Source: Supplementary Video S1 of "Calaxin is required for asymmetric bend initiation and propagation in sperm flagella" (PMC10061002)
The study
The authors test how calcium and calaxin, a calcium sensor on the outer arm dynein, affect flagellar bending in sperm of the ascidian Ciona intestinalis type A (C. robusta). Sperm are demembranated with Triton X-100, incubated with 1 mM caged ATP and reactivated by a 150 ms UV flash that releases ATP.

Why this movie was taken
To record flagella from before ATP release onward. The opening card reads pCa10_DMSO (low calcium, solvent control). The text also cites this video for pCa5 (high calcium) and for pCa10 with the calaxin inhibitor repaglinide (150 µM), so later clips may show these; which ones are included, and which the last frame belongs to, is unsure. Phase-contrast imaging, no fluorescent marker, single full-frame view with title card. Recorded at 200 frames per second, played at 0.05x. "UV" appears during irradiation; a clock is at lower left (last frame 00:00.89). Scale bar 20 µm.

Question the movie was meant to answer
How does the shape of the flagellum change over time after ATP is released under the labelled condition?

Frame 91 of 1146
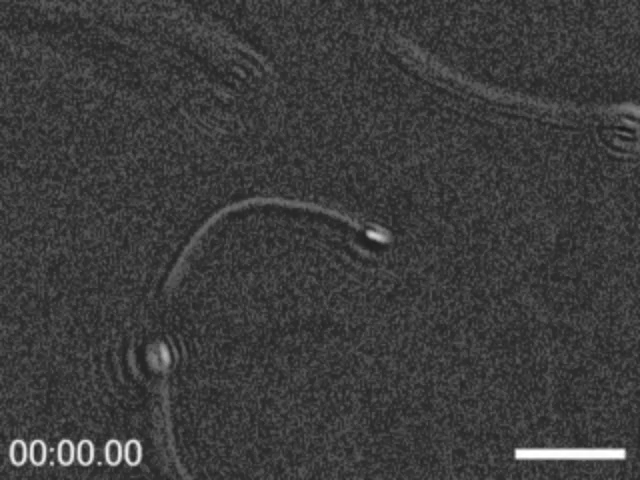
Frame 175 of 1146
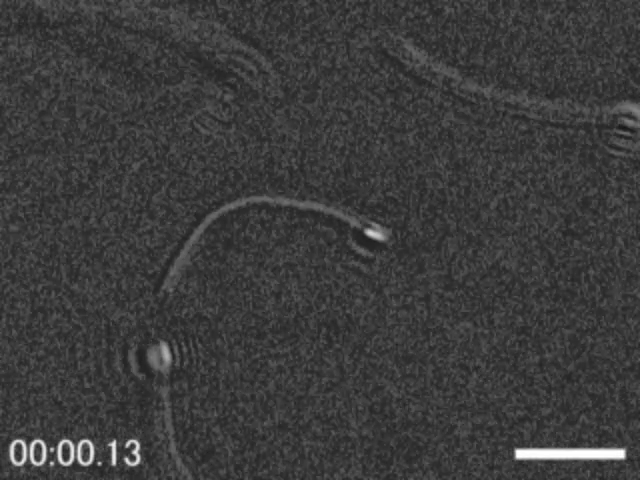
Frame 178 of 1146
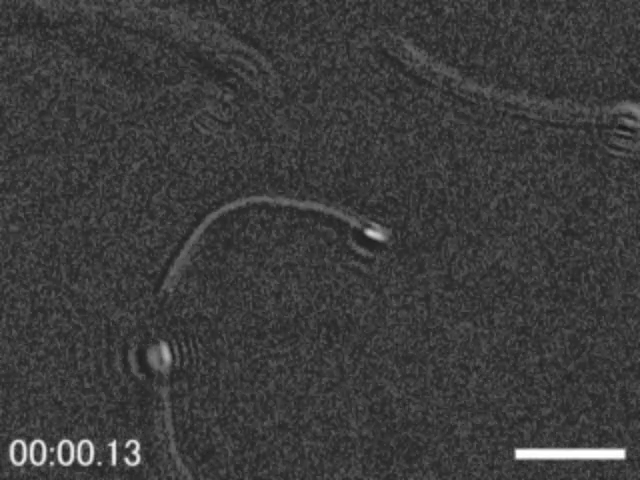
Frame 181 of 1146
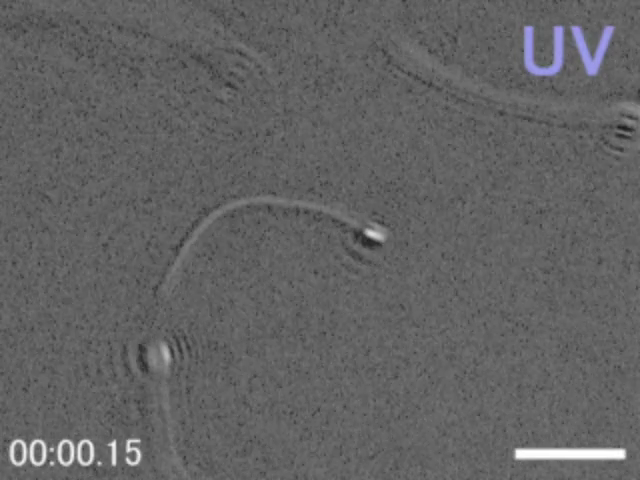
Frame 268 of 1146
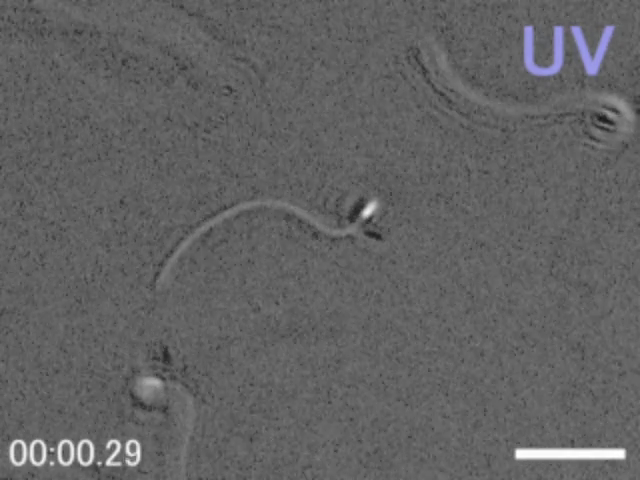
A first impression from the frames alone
The first large bend has the same handedness in the image in all three focused cells; the resting arc is what differs. Traced from head to tip, the pCa10 resting arc turns anticlockwise in the image and both pCa5 resting arcs turn clockwise. The first large bend is clockwise in all three focused cells (frames 268 and 775). The lower pCa10 neighbour also goes from a slight anticlockwise curve to a clockwise basal bend. The contrast 'opposes the arc at low calcium, matches it at high calcium' therefore depends on using the arc as the reference. If cells lie the same way up against the glass, as chiral swimmers near a surface often do, the same dynein set could start both beats, and the resting arc would be the part that varies with calcium or cell. If the pCa10 cell lies flipped, the earlier reading stands. The frames cannot tell which way up a cell lies.

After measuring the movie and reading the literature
Same on-screen first bend is mostly coincidence
Three sharply focused sperm start beating with a bend that turns the same way on the screen, but over two movies only 5 of 9 sperm start that way, and the focused low-calcium and high-calcium cells then veer in opposite directions, so they are probably lying opposite ways up and starting with opposite bends, as the authors reported.

The deciding test is missing: no marker shows which way up any cell lies, so which dyneins start a beat is untested here. What follows is a count over two movies.

A sperm flagellum beats nearly in a plane, so the same anatomical bend looks clockwise or anticlockwise depending on the side facing up. The first reader noticed that three focused cells, one at low and two at high calcium, begin with a clockwise bend, and suggested that one dynein set might start both beats while the resting arc varies.

The observation is right. The resting arc is -0.047 rad/µm (anticlockwise) in the focused pCa10 cell and +0.033 and +0.040 in the pCa5 cells; first basal bends are +0.195, +0.434 and +0.355, against a pre-flash SD of 0.004-0.007. The blurred lower neighbour agrees by eye.

The interpretation is not supported. Across nine readable cells the first bend is clockwise in five: 4 of 5 in control clips, 1 of 4 with repaglinide. The control exception, the upper-right pCa10 neighbour, has a clockwise arc and starts anticlockwise; it is out of focus. Both pCa10+repaglinide cells do the same in sharp focus (-0.228, -0.184). At pCa5+repaglinide one cell bends each way. Relative to the arc, the pattern is tighter: opposed in 5 of 5 pCa10 cells, continued in 2 of 2 pCa5 control cells.

Beating gives a partial test of orientation. Steady mean curvature keeps the sign of the arc in 4 of 5 traced cells and is near zero in one. Heading drifts clockwise in the focused pCa10 cell (+126 deg/s) and anticlockwise in both pCa5 cells (-545, -657); the two repaglinide cells give no clear drift. The inference, at about 0.8, is that the focused pCa10 cell lies flipped, so its clockwise bend is the opposite anatomical bend.

The source paper already handles this. It assigns principal and reverse bends from the established beat, checks them against swimming path, and reports reverse-first in 90.9% at pCa10 and principal-first in 81.9% at pCa5. Figure 2 appears to plot these very cells.

Evidence against my reading: the control clips alone lean clockwise; repaglinide-right had an anticlockwise basal curve before the flash; and near the base at pCa10 the steady bend is larger on the first-bend side in two of three traced cells, so low-calcium labels are less secure. What remains new is a small tally, not a mechanism.

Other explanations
(a) Same dynein set starts both beats; the arc is what varies (first reader). For: CW first in 4 of 5 control cells. Against: CCW first in the upper-right control neighbour and both pCa10 repaglinide cells; opposite heading of pCa10 and pCa5 focused cells. Needs a marker to exclude. About 0.08. 
(b) No fixed rule; the first bend is set by prior mechanical state or basal shape. For: the paper has 9.1% and 18.1% control exceptions and cites Goldstein 1979; repaglinide-right and pCa5+repaglinide-right enlarge a pre-existing basal curve. Against: 5 of 5 at pCa10 against the main arc, and Fig 4. About 0.09. 
(c) Camera or export mirroring between clips. Cannot be tested. It cannot explain two hands inside the pCa10 control clip or inside the pCa5+repaglinide clip. About 0.03.

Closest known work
Nearest: PMC10061002 (opened): same cells and same contrast, stated as R-first versus P-first in 55 and 74 control sperm. Left as new: only the small arc-sign tally (5 of 5, 2 of 2) and the image-handedness tally (5 of 9), too few to be a finding. PMC4924999 (opened, passages): in Chlamydomonas axonemes the principal bend has the sign of the static curvature and lies outside the swimming path; same relation as seen here in steady beating, other organism, no initiation. PMC4365479 (opened, passages): Ciona sperm circle and switch asymmetry; passages returned give no handedness or initiation. PMC7595685 (not opened, search text only): Leishmania beat has fixed polarisation shown with flagellar-associated structures. Goldstein 1979 and Tani & Kamimura 1998 known only through the source paper.

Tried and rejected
First tracing with tight boxes cut off the pCa10 cell; redone with moving windows. One run returned nothing. Smoothed head-path turning gave +19, -43, -57, -12, +4 degrees over few beats; replaced by heading slope with block bootstrap, same signs. Upper-left pCa10 cell too blurred. Two-point tracing of the upper-right pCa10 and both pCa5+repaglinide cells: basal 4 µm goes from -0.106 to -0.266 (right, CCW) and +0.01 to +0.154/+0.204 (left, CW); traces at 835-841 (left) and head hooks rejected. The pCa5+repaglinide arcs were not scored because a round body overlaps each flagellum; if the line beyond it belongs to the left cell, that cell's first bend opposes its arc, against a strict pCa5 rule.

